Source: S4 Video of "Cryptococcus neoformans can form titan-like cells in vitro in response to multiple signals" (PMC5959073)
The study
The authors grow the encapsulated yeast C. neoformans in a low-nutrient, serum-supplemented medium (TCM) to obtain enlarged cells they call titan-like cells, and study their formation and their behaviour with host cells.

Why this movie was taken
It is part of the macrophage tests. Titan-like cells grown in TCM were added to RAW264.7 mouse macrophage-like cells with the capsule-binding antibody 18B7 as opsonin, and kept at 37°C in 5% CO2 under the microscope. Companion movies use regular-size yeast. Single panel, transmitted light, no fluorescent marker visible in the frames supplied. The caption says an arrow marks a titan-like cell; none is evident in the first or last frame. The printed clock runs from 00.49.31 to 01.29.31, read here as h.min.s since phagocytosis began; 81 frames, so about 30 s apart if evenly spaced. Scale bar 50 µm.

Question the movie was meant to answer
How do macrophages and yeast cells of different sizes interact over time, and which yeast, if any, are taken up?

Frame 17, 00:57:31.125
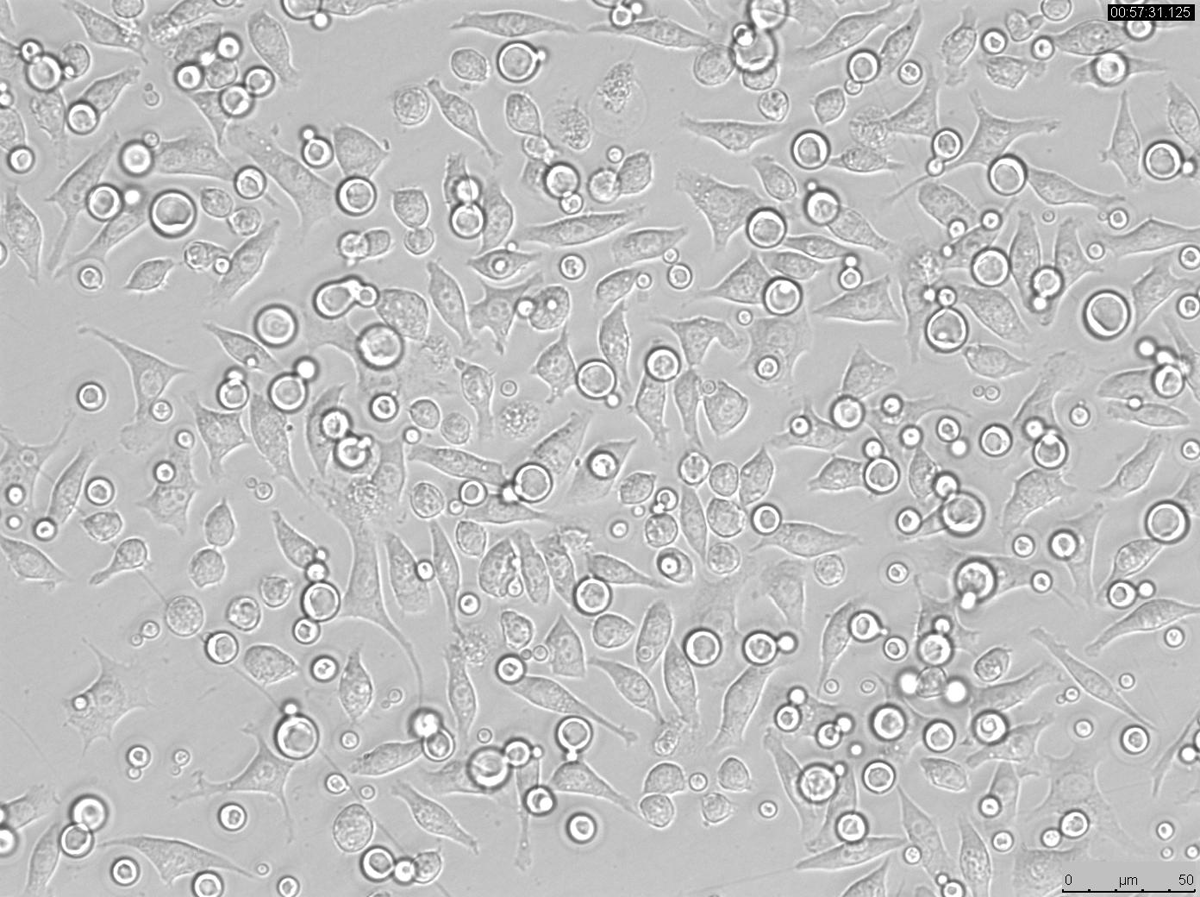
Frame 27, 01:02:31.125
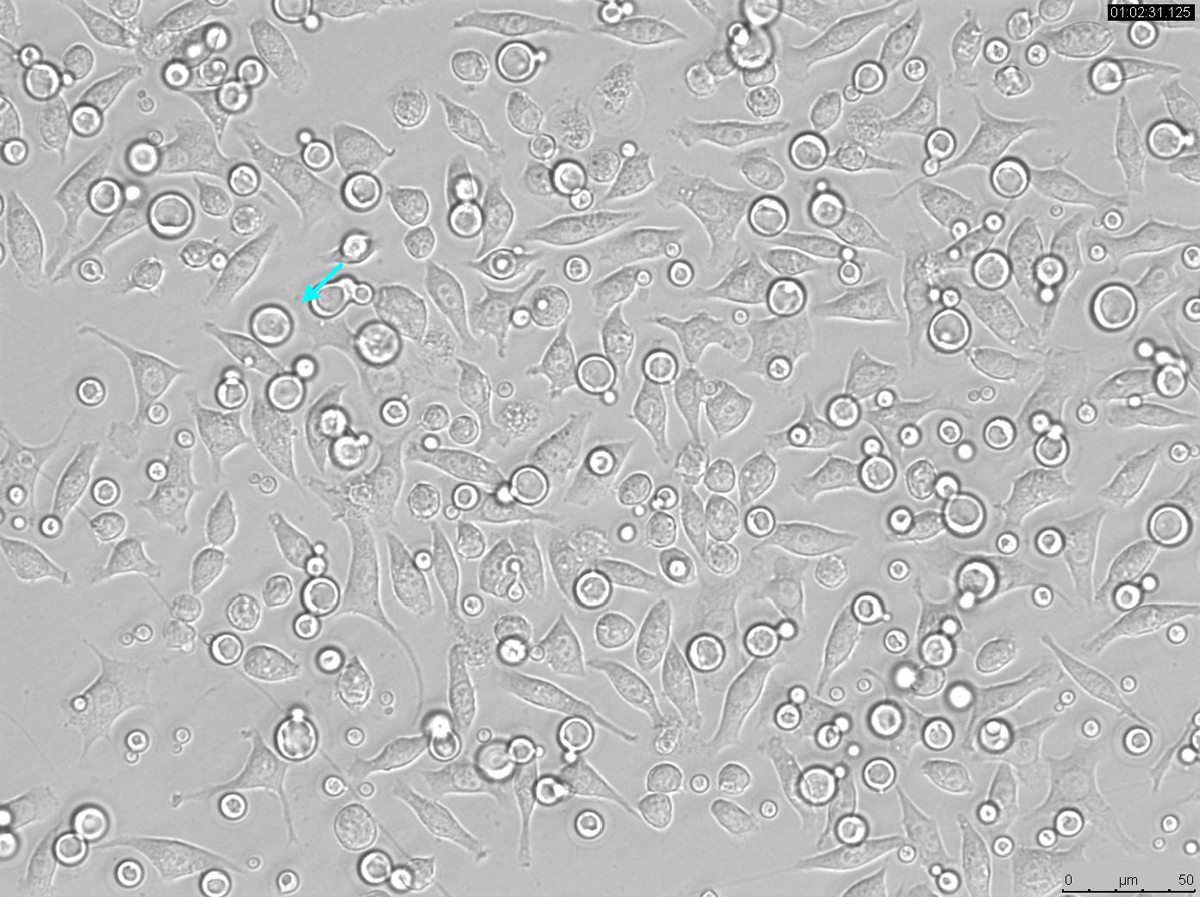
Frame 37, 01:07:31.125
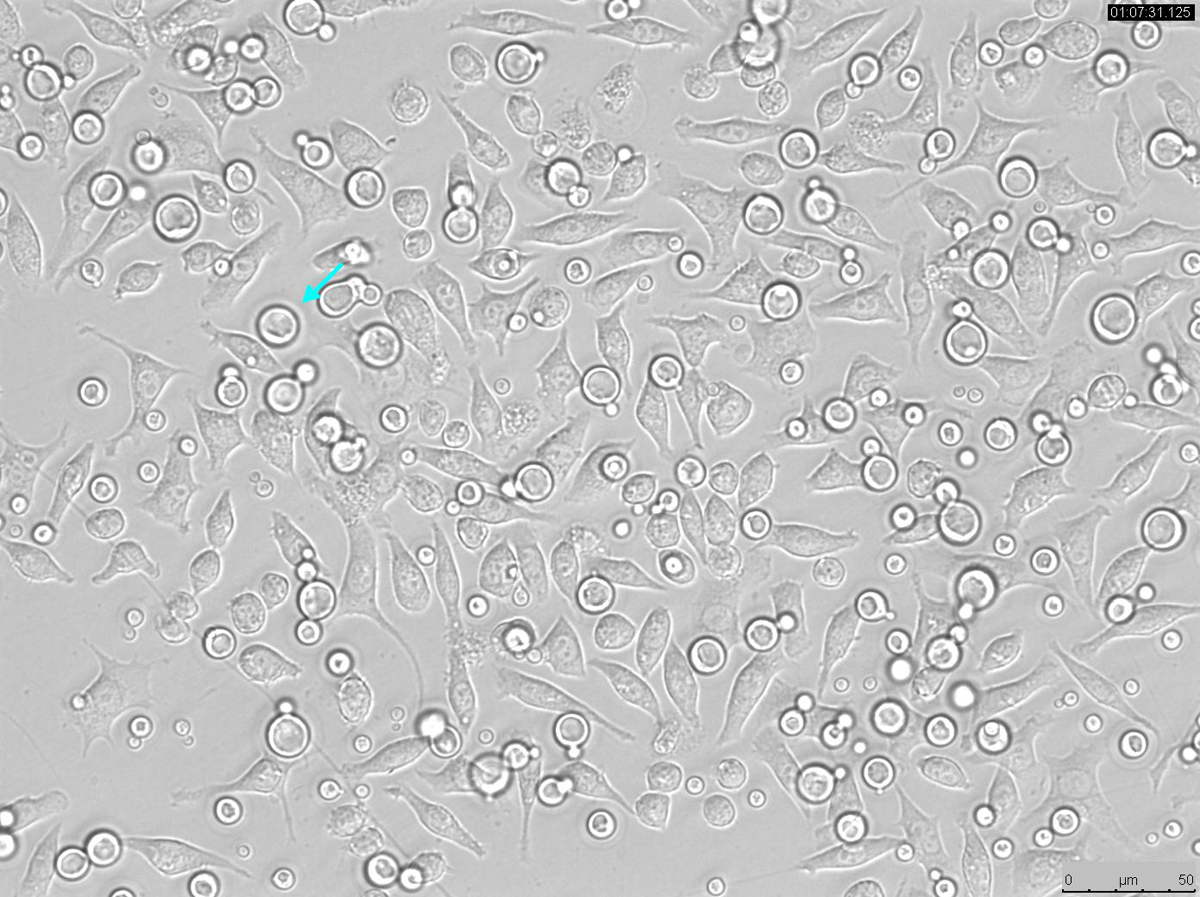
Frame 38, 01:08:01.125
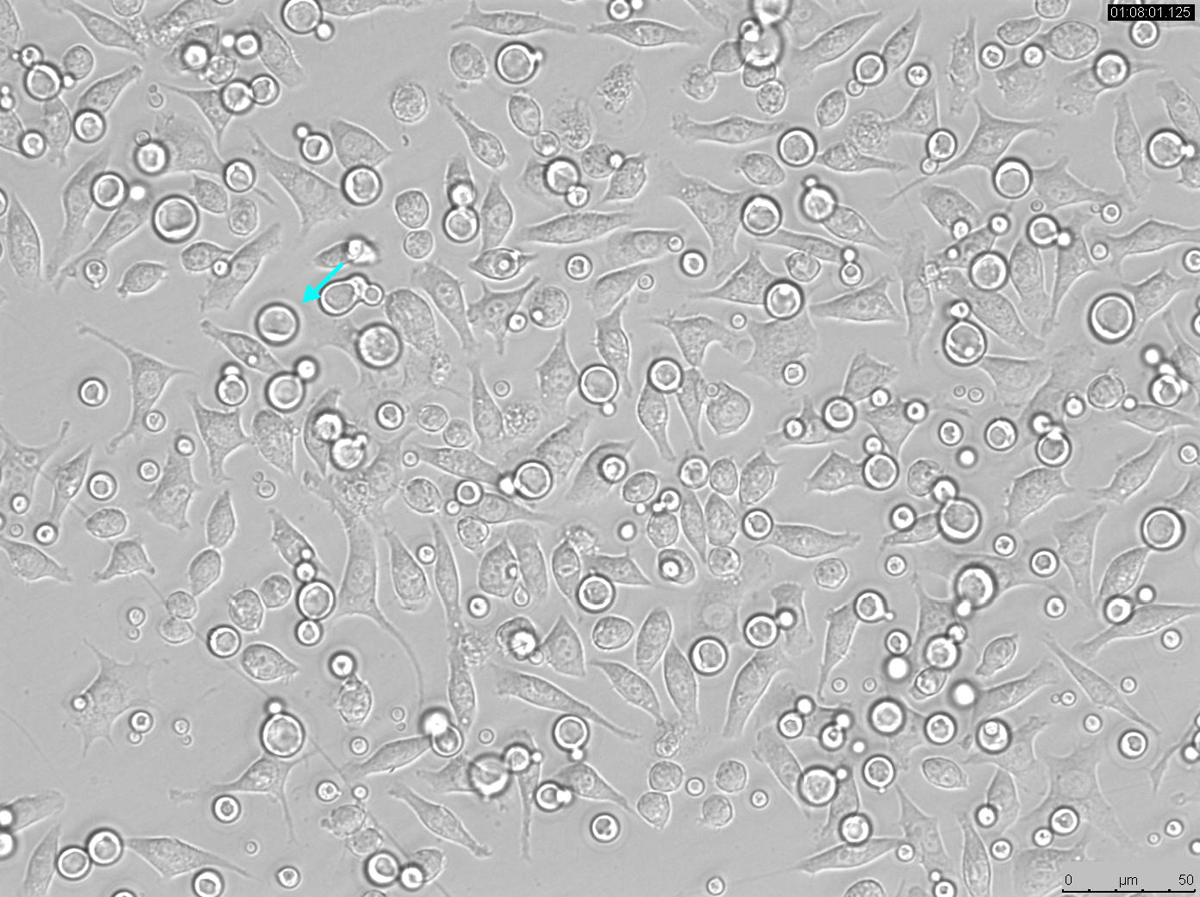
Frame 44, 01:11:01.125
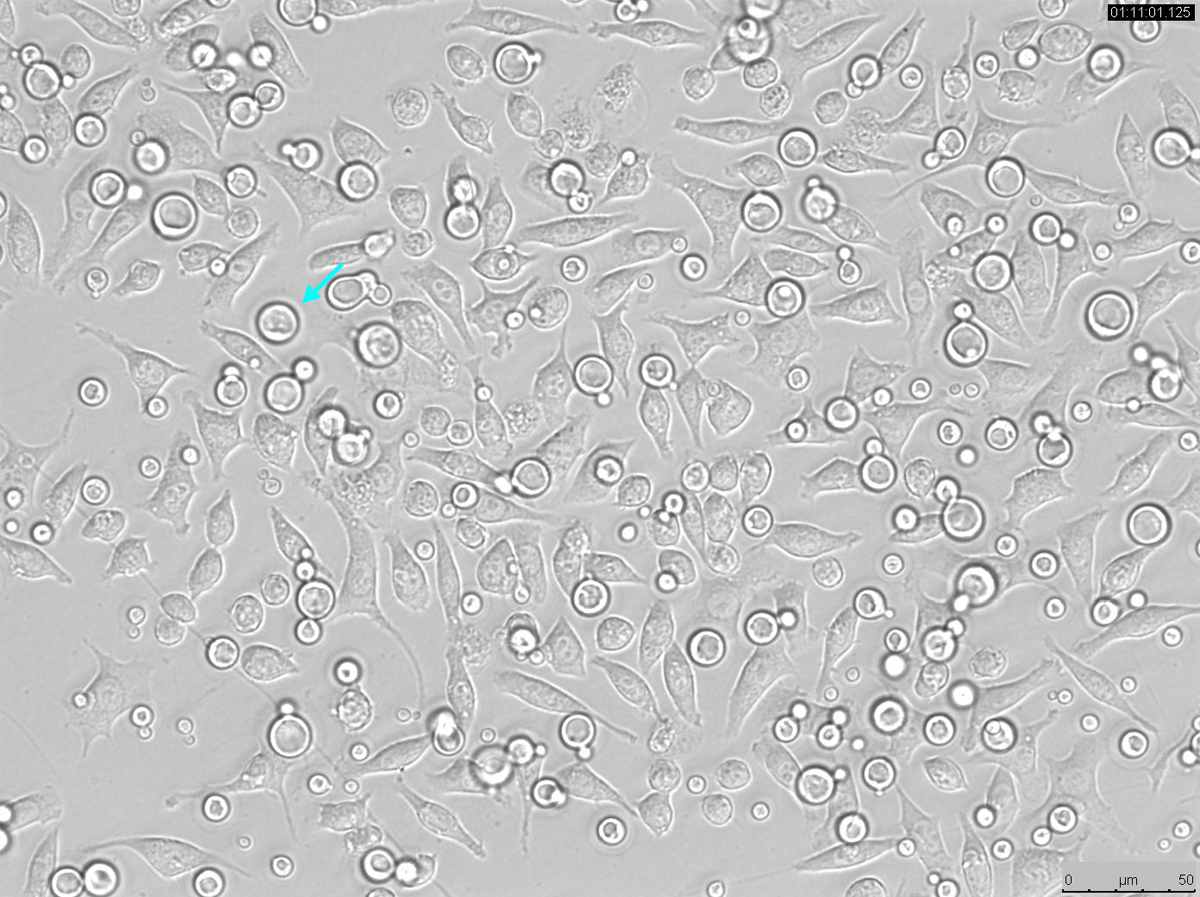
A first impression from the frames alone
One of the largest yeast travels steadily about 15 to 18 µm toward neighbouring macrophages without uptake. Seen: on the contact sheets this yeast keeps moving inward from about 00:57 to 01:29. The total is about one body width, and most of it falls between about 01:02 and 01:20. Its ring stays complete. Medium and budded yeast nearby shift the same way by roughly 10 µm, while the large budded yeast further in moves only about 3 µm. The frame-by-frame notes recorded 1 to 3 µm jostling and missed the accumulated path. Inference: macrophages may tow even titan-sized cells, directly or through a linked capsule-antibody mat, so force generation and membrane closure would be separable. A local current or slope is the main alternative, and the shared direction of the neighbours makes it a serious one.

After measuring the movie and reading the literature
A giant yeast shifts, but towing is unproven
One very large yeast lying among immune cells shifted about one body width without being eaten, but a third of that was a short jump during which the nearby immune cells stayed almost still, and being the farthest-moving of 21 large yeast it travelled little more than chance jostling would give.

Macrophages cannot swallow titan-sized Cryptococcus. The first reader asked whether they can still haul one about. The displacement is real in one yeast; hauling is not shown, and this movie has no control that could exclude it.

The yeast, about 14 µm across, moves 17 µm inward in 40 minutes, in a field stable to one pixel, with its ring whole. It does not travel steadily. It creeps under 3 µm in 18 minutes, jumps 6.4 µm in 90 seconds, then wanders about 10 µm more.

A yeast-centred view shows a macrophage neck at its lower left and another cell at its upper right. In the jump both cell bodies move about 1 µm or less, while the same method recovers the yeast's own step. The neck contact slides round the yeast, although its estimated position follows about half the path. That is not a load drawn in by a retracting body, but pulling at the tip remains possible. I first thought that release from the upper-right cell caused the jump. Looking again, that contact is still there at frames 39-40 and gone a few frames later, so the loss may be a consequence. Four of 21 large yeast make jumps of 5 µm or more, and the other three show no clear contact loss.

The distance is not remarkable. This yeast was chosen as the farthest mover of 21. Its own steps in random directions give p of 0.05-0.07, and two of 21 below 0.1 is what chance predicts. Against this, its path is unusually straight (97.7th percentile), a block test that keeps the jump intact gives 0.004, and tracking noise makes the random-step test lenient. Yeast with less contact tended to move more, but this yeast has ordinary contact. Small yeast in both companion movies often move as far.

Neighbours share a 3 µm inward bias but not the jump, so a current is at most a small part. The capsule is about 7 µm thick and invisible here (S3 Fig), so hidden linkage cannot be excluded.

A second large yeast moved as far between macrophages, still uneaten. The count is therefore two of 21 compatible with surface transport and none of 21 demonstrating it.

The paper reports non-uptake and, in the passages searched, not movement. Force on engulfed hyphae and transfer of internalised yeast are known. Beads, antibody-free wells and an actin inhibitor would decide. I score it low: probably ordinary wandering among changing contacts.

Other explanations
1) Pulling by a macrophage process or tip, about 22%. For: persistent neck contact, straight path, contact point that follows partway; a second large yeast shifts from one macrophage's tip onto others. Against: cell bodies near-stationary in the jump; the contact slides from about 130 to 95 degrees round the yeast; the yeast ends beside, not on, the attached body. Examined closely in 2 of 21 large yeast; towing demonstrated in 0.
2) Slow local current or slope, about 8%. For: near neighbours average -3.0 µm the same way. Against: step correlations vanish beyond about 25-40 µm; neighbours do not share the jump.
3) Invisible capsule-antibody linkage to neighbours, about 4%. For: S3 Fig shows a capsule about 7 µm thick that bright field does not show, and steps correlate 0.26 at 15-25 µm. Against: target versus its 8 nearest neighbours only -0.10 to 0.22. Not excluded.
4) Drift, focus or splice, <1%.

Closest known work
Nearest opened: PMC5959073 (opened), same movie, reports non-uptake; what is left over is only the displacement of 2 of 21 large yeast, with cause untested.
PMC8053999 (opened at passages): macrophages including RAW264.7 fold engulfed hyphae and it cites force at the cell surface during yeast uptake; differs in being internalised targets. So mechanical force on hard-to-engulf fungi is not new.
PMC1976318 (opened at passages): macrophage-to-macrophage transfer of internalised C. neoformans; here the yeast stays outside.
PMC2887476 (opened at passages): titan cells reduce phagocytosis; no movement in the passages seen.
Not opened, abstracts only: PMC9302974 (Dragotcytosis), PMC2887474 (giant cells).

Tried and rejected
Macrophage segmentation by texture failed and is unused. Template tracking of the tall left macrophage lost lock (NCC 0.45). A gap measurement for the upper-right contact failed: it returned a constant 3.4 µm from the ring halo, and the thresholded contact extent was noisy, so the order of contact loss and jump is by eye only. The contact score includes halos, neighbours and not the invisible capsule, and is confounded with size. First detector script gave no output. My first version said release caused the jump; that is withdrawn.

